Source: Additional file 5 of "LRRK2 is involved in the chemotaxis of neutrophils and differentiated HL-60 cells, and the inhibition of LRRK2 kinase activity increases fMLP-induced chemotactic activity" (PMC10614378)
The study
The authors use Lrrk2 knockout mouse neutrophils, and human HL-60 cells differentiated into neutrophil-like cells with DMSO (dHL-60), to ask whether the kinase LRRK2 has a role in chemotaxis towards the bacterial-type peptide fMLP.

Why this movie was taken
It is one of the two-dimensional chemotaxis assays in a Dunn chamber, with the outer well containing 10 nM fMLP. From the file order it is most likely dHL-60 cells expressing doxycycline-induced Lrrk2 shRNA (sh2), to be compared with cells carrying an irrelevant shRNA. This is not certain: the supplied caption does not match the file, and no condition is printed in the frames. Single panel, transmitted light, no fluorescent marker; the coloured dots and lines are tracks of individual cells. By the methods, images were taken every 15 s for 30 min, which fits the 120 frames. No scale bar or clock is visible, and which edge faces the fMLP well is not stated.

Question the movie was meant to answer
How do these cells move in an fMLP gradient, how fast and in which direction?

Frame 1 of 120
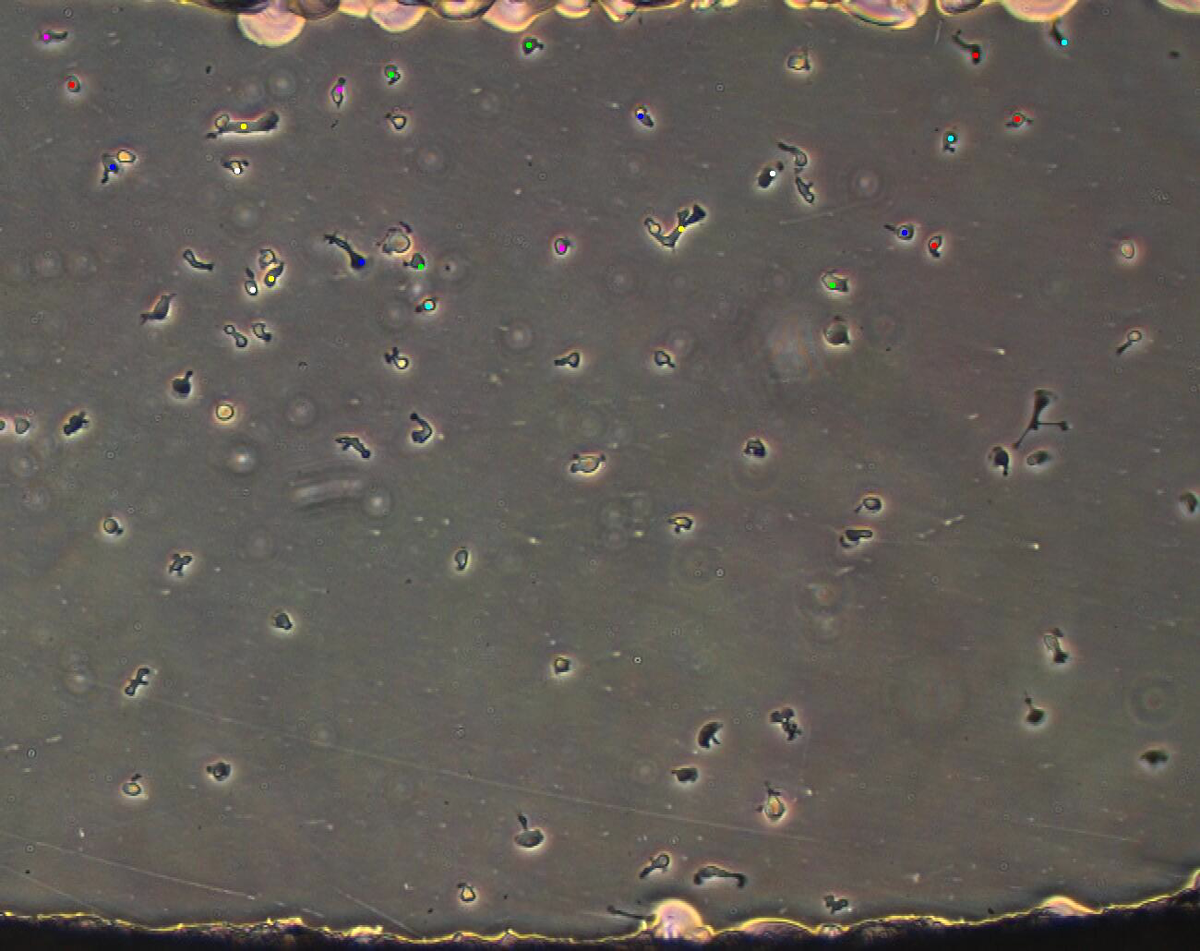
Neutrophil-like cells, probably dHL-60 carrying an inducible Lrrk2 shRNA, lie scattered over what is most likely the glass-facing bridge of the Dunn chamber, where fMLP diffusing from the outer well should form a shallow gradient. In neutrophils generally, fMLP binds the Gi-coupled receptor FPR1. Gβγ, PI3K and Rac then drive branched actin into a leading pseudopod, while RhoA and myosin II contract the rear and pull the uropod free. A cell steers by keeping its front on the side where more receptors are occupied. The experiment asks whether cells that probably have less LRRK2, a kinase with its own GTPase domain, still move as fast and as straight.

Many cells have already broken symmetry. Some are drawn out with a broad end and a thin tail, several have forked or multiple protrusions, and the thin, dark ones in phase contrast are probably well spread. Others stay compact and bright-edged, with at most a small protrusion, and one is nearly spherical, so it is probably weakly attached or unpolarised. The long axes share no obvious direction, so polarity is present without visible common alignment. The tracked cells, clustered toward one well edge, have only starting points, so speed and direction cannot yet be judged.

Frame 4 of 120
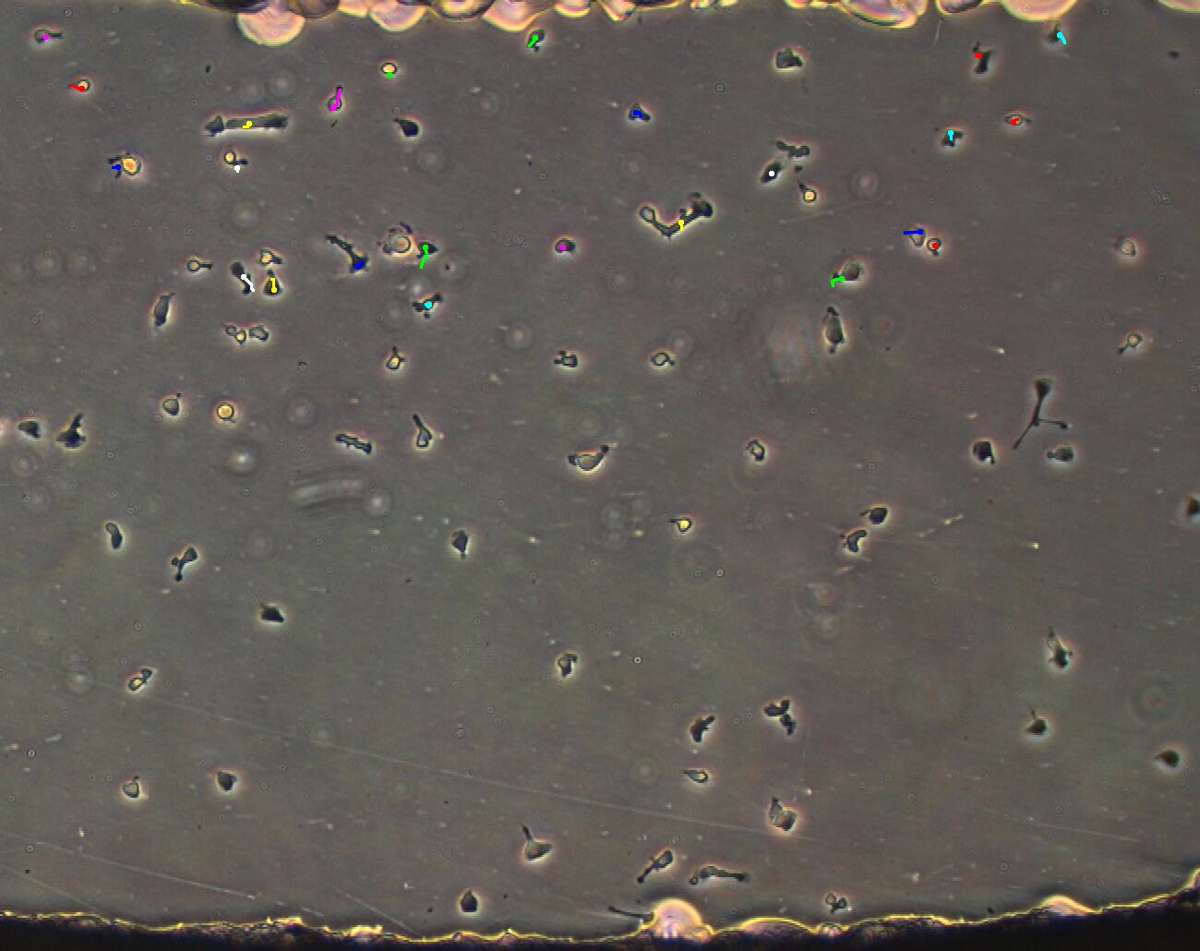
The cells are remodelling their cortex faster than they travel: in about 45 s many change shape, while most move less than a body length. A compact cell near the upper well edge flattens into a broad, dark fan, probably as Rac-driven branched actin pushes out a lamella that adheres to the glass. Others go the opposite way, including a branched cell that gathers into a bright, rounded body with a small protrusion, probably as myosin II contracts it and adhesions release. Protrusion and retraction are therefore both active, but out of step between cells.

The first short tracks point toward either well or sideways, so no shared direction has emerged; three intervals are too few to judge gradient sensing. The three-armed cell stays almost in place, as does the long cell with two broad ends, perhaps because opposing ends remain anchored, although the latter could be two touching cells. The spherical cell neither polarises nor moves, consistent with its being inactive or weakly attached.

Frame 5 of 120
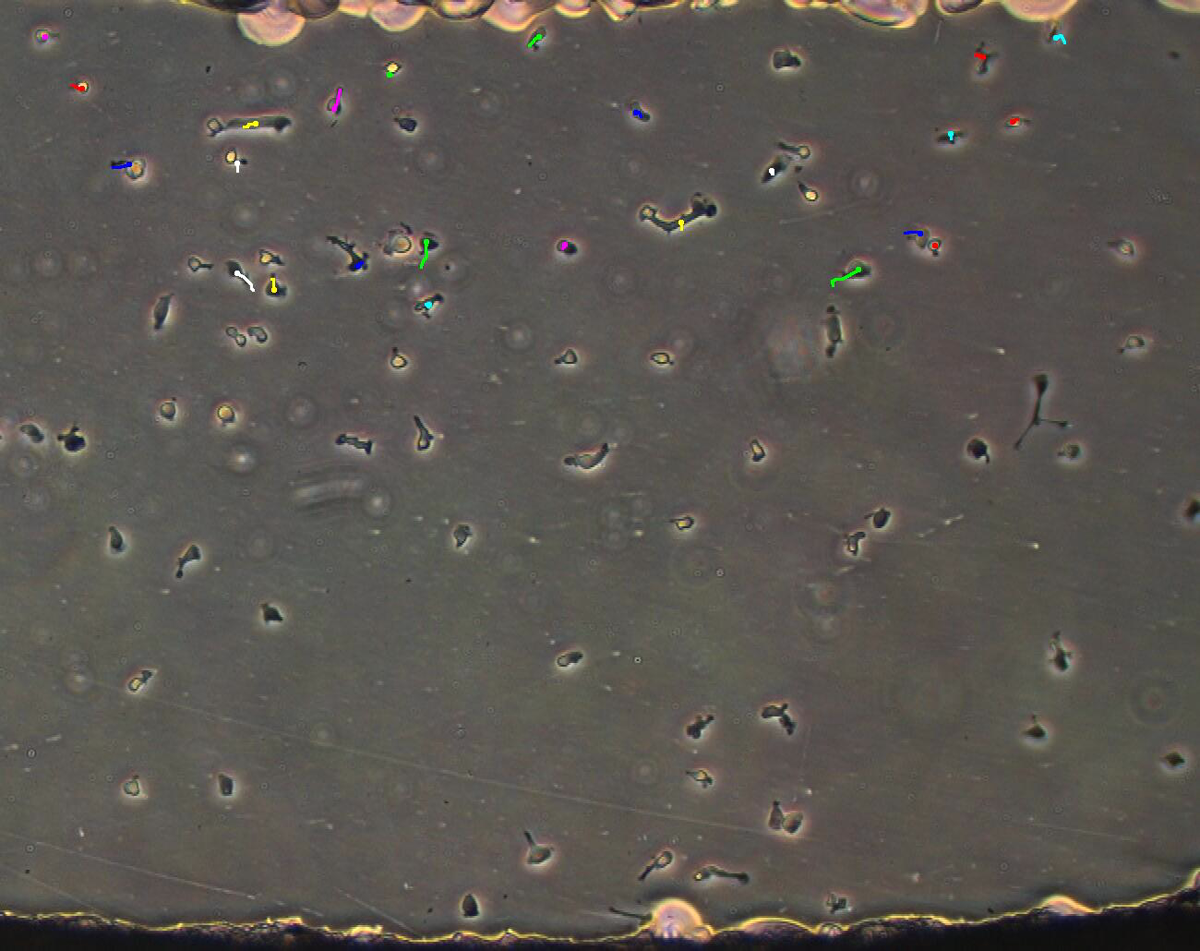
A few cells now keep one front for several intervals, while most are still reshaping in place. The most displaced tracked cell, near the middle of the field, continues along nearly the same line for a fourth step. In the dense group, one elongated, two-lobed cell advances its forward lobe and narrows behind it. That is what front protrusion coupled to rear contraction would produce, probably Rac-driven actin ahead and myosin II behind. These persistent cells head in different directions, so this shows stable polarity but not yet gradient sensing.

Elsewhere, polarity is being reset: a cell far from the wells' edges pulls in its long upper arm and gathers into a broad body with short spikes. One end of the long cell rounds up with a bright edge while the other stays spread, favouring the two-touching-cells reading, though a single cell could be releasing one end. The three-armed and spherical cells barely change.

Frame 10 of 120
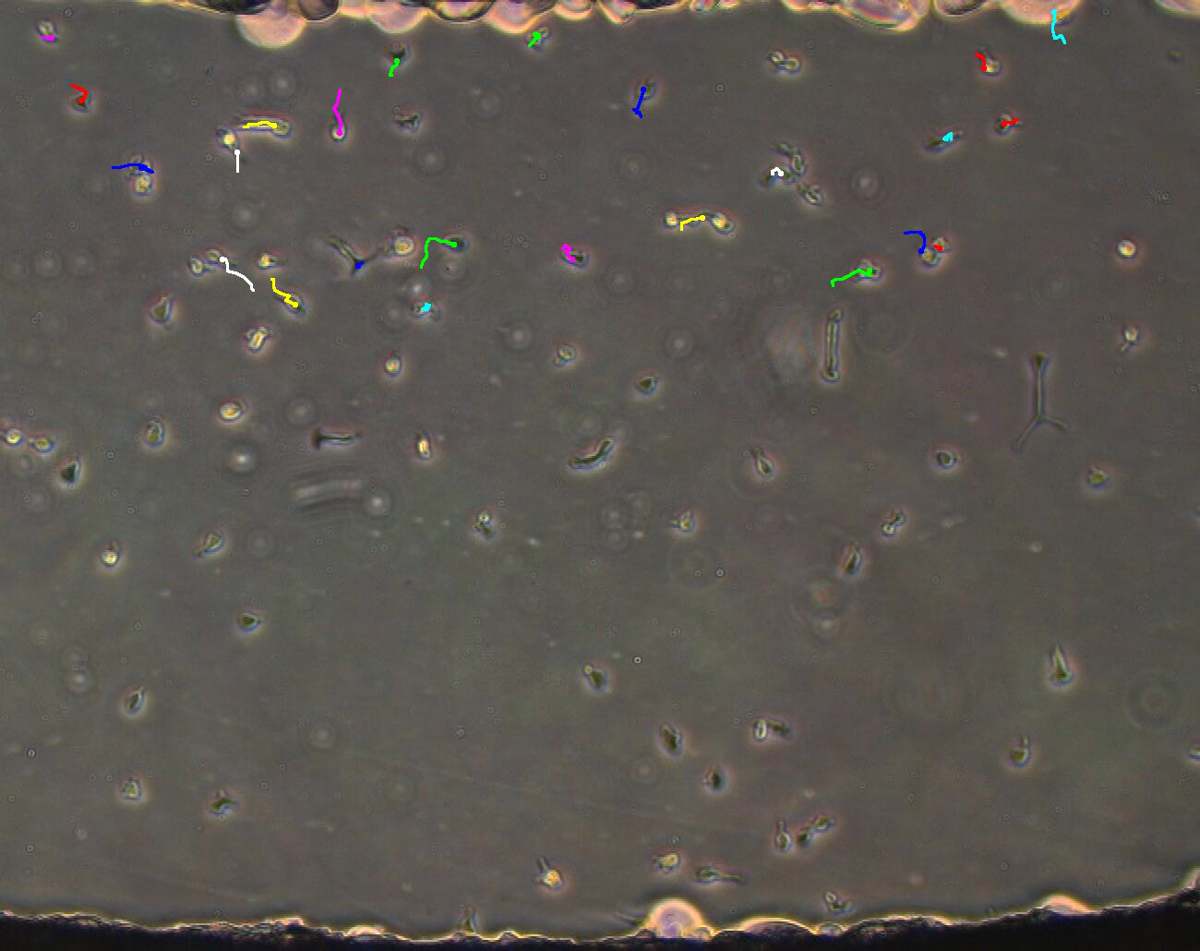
A shared direction is appearing near the lower well, while cells elsewhere are still choosing fronts. Over 75 s about ten of the eleven moving cells in the third of the bridge next to that well step toward it, by up to about a body length, and some carry a body facing it with a narrow tail behind. Most movers in the middle third go the same way. Stationary cells do not shift, so this is crawling; if fMLP comes from the lower well, the nearest cells may simply meet it first, which is a guess.

The tracked cells all lie nearer the upper well and do not share the bias. One in the dense group first moves toward the nearer well, then turns almost 90° and travels along the bridge; another turns toward a close neighbour. The previously most persistent cell slows. A few hold course, but in opposite directions: one reaches the near well edge while another heads away from it. Probably competing Rac-driven protrusions replace one another at the front.

The three-armed cell stretches, its broad end advancing while the thin arms stay put, suggesting protrusion without rear release. Another forked, elongated cell now appears as two compact bodies joined by a thin strand: either contraction toward both ends of one cell, or two cells separating. The nearly spherical cell becomes ovoid, so it is not inert. Focus drifts here, so brighter bodies alone do not show rounding.

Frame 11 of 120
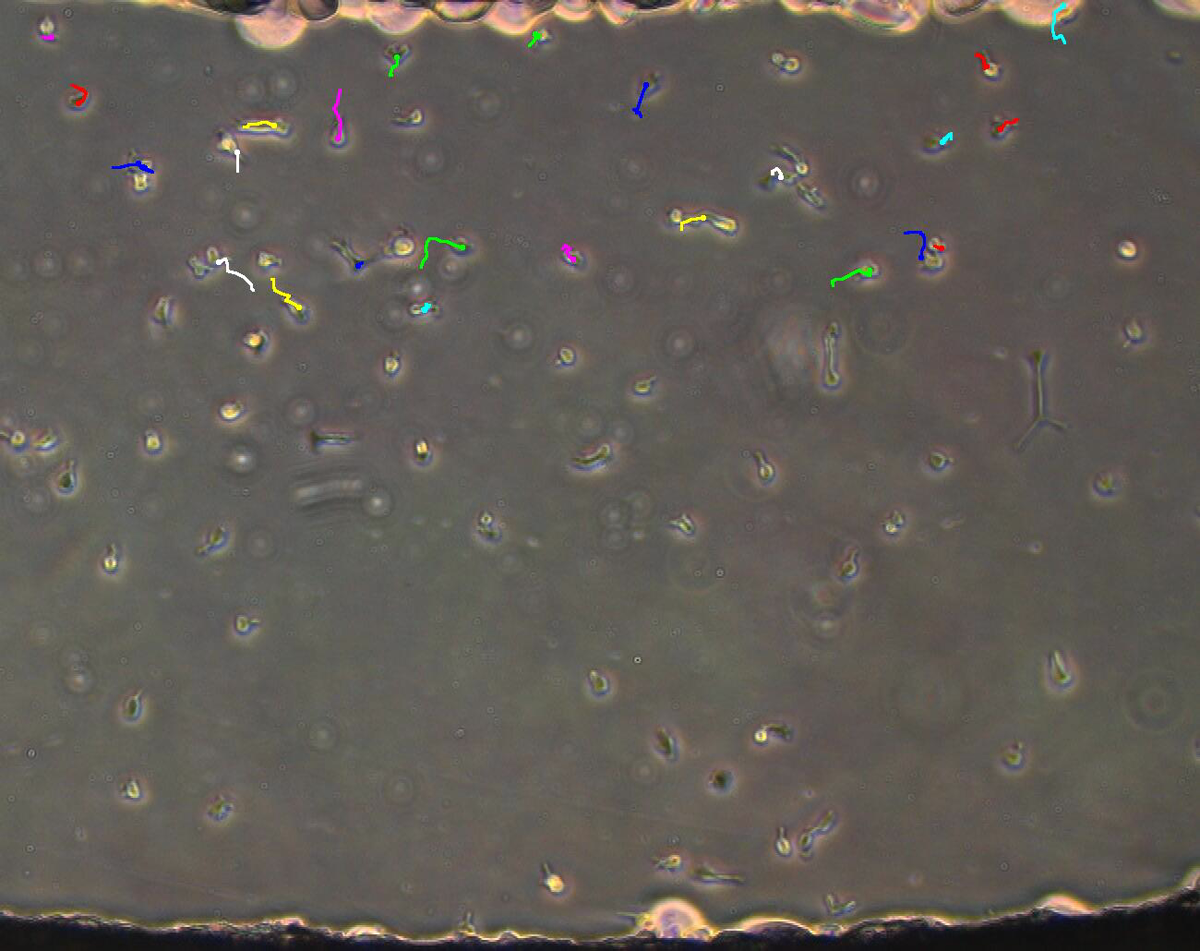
The cells keep reshaping faster than they travel, but below the tracked group the small steps agree: of the cells in the lower two thirds of the bridge that shift in these 15 s, nearly all shift toward the lower well, by a fraction of a body length. Nearer the upper well there is still no common bias. The tracked cell that made the near-90° turn continues along the bridge, so its new front has outlasted the turn, while a nearby cell and another nearer the upper edge keep heading away from that edge. Other tracks shift sideways or stay clustered.

Midway across the bridge, a long strap-shaped cell shifts as a unit: its lower end advances as its upper end withdraws. This is probably actin-driven protrusion coupled to myosin II contraction and rear release. A triangular, spread cell at the left narrows into a compact body with a thin projection, as if its lamella has collapsed.

The two bodies joined by a strand have not moved apart, and their connection looks broader, which weakens the case for separating cells. The three-armed cell barely changes, consistent with anchored arms.

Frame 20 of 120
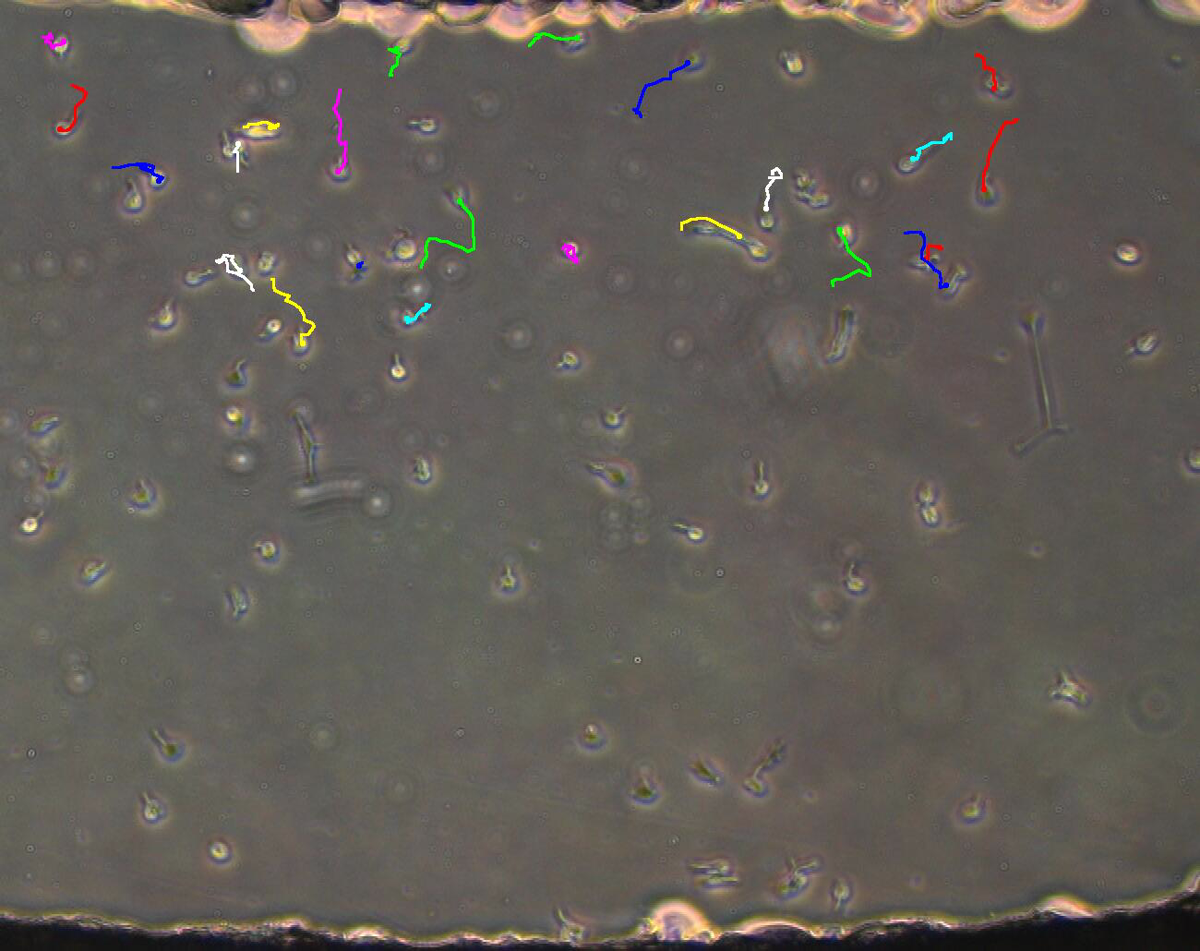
The bias toward the lower well holds in the lower two thirds of the bridge and now begins to show among the tracked cells. Over about 135 s, roughly five in six moving cells in the middle and lower thirds step that way, and about two thirds of the tracked movers do, including one in a long, nearly straight run; one untracked cell reaches the lower edge. Several carry a compact body facing that well and a thin tail trailing behind, as expected if Rac-driven fronts stabilise on one side while myosin II pulls in the rear. Near-stationary cells among them argue against bulk flow. This could be fMLP sensing that is strongest near the lower well, but the source side is unknown and the bias is incomplete: nearest the upper well headings stay mixed, and two tracked cells turn back toward it.

The T-shaped spread cell swings its long axis nearly 90° as new arms replace the old one. The strap-shaped cell reverses, withdrawing its lower end. A compact, lobed body in the dense group resolves into two motile cells, probably touching cells parting rather than division. The three-armed cell stretches further, its fork still anchored.

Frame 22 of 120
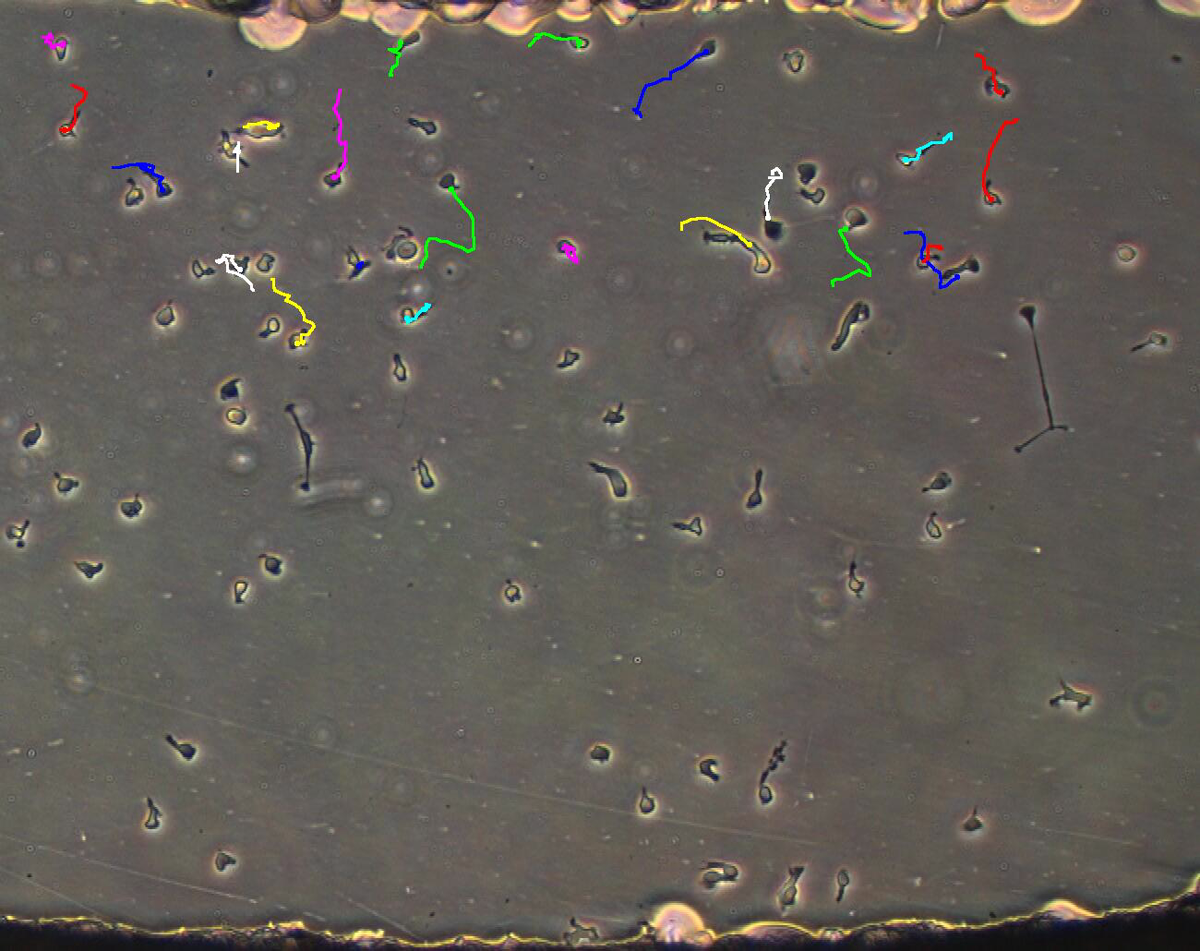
Downward bias persists, though 30 s is short and many cells are mainly reshaping. Now that focus has returned to the glass, several cells resolve into a broader body toward the lower well with a narrow tail behind, so the polarity inferred in the last note was real, although focus exaggerated the compact, bright bodies. Near the lower well, several cells step downward again while the forked end of the three-armed cell stays fixed, again arguing against drift. Yet two tracked cells keep climbing toward the upper well, so cells either read a shallow gradient unevenly or some are moving independently of it.

One tracked cell beside a neighbour abandons its downward heading and spreads a broad, dark front up and sideways, probably a new Rac-driven lamella outcompeting the old. The strap-shaped cell continues its reversal, its lower end shortening as its upper end broadens. Two touching cells midway across part, their bodies already distinct before, so this is contact release rather than division.

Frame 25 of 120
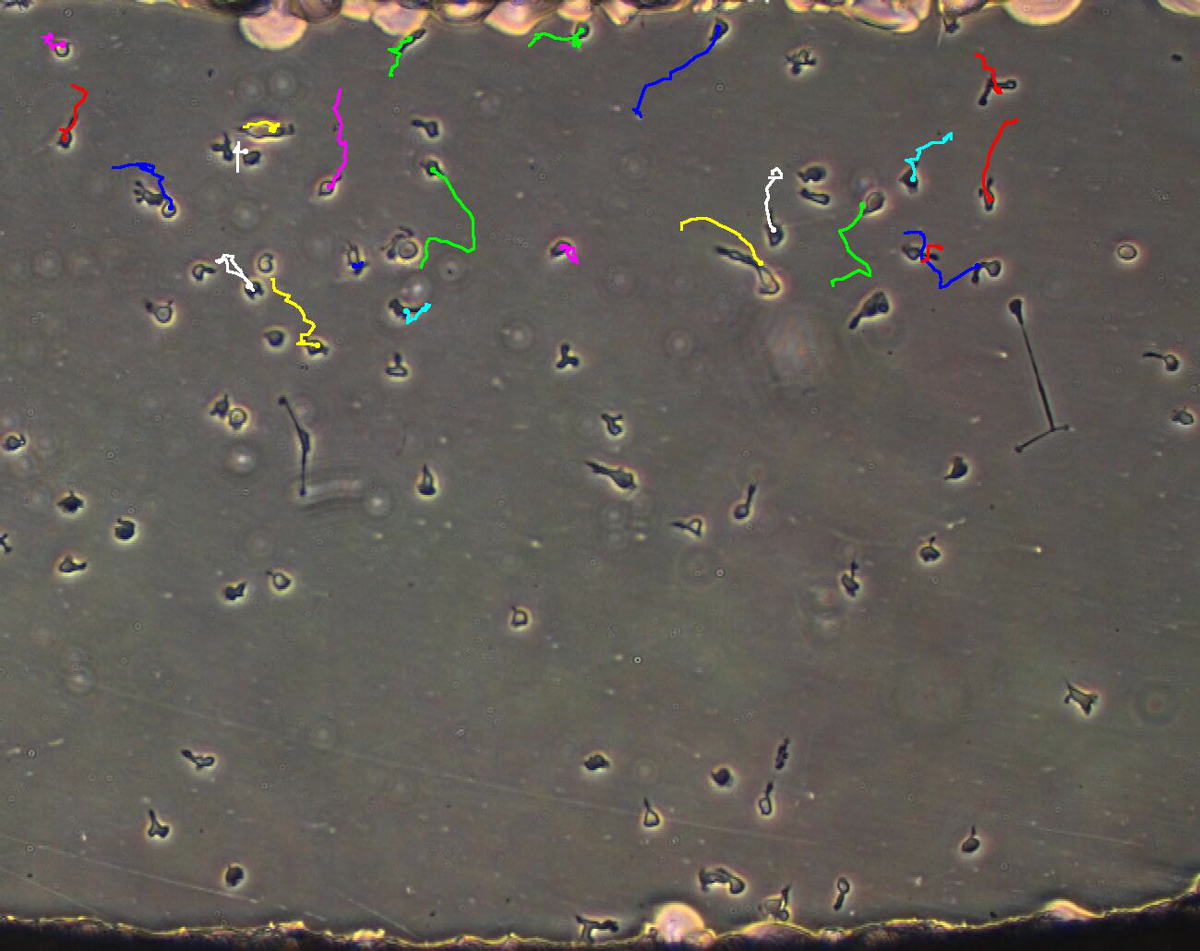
Fronts chosen earlier are now carrying cell bodies, and the bias toward the lower well persists as an average rather than a rule. Over 45 s several untracked cells in the middle and left of the bridge step down, the clearest by about a body length, and one tracked cell bends its oblique course straight toward that well. Another tracked cell keeps climbing until it reaches the upper edge, and two others also move upward, so partial sensing and independent wandering both remain possible.

The cell that spread a new front beside its neighbour has moved off that way and become compact. This supports front replacement: protrusion came first, then probably myosin II drew in the rear. The strap-shaped cell likewise withdraws its lower end into a shorter, broader body, completing its reversal.

The three-armed cell's broad end swings sideways about its fixed fork, its shaft staying straight, as though under tension from unreleased adhesions. The spherical cell still does not move.

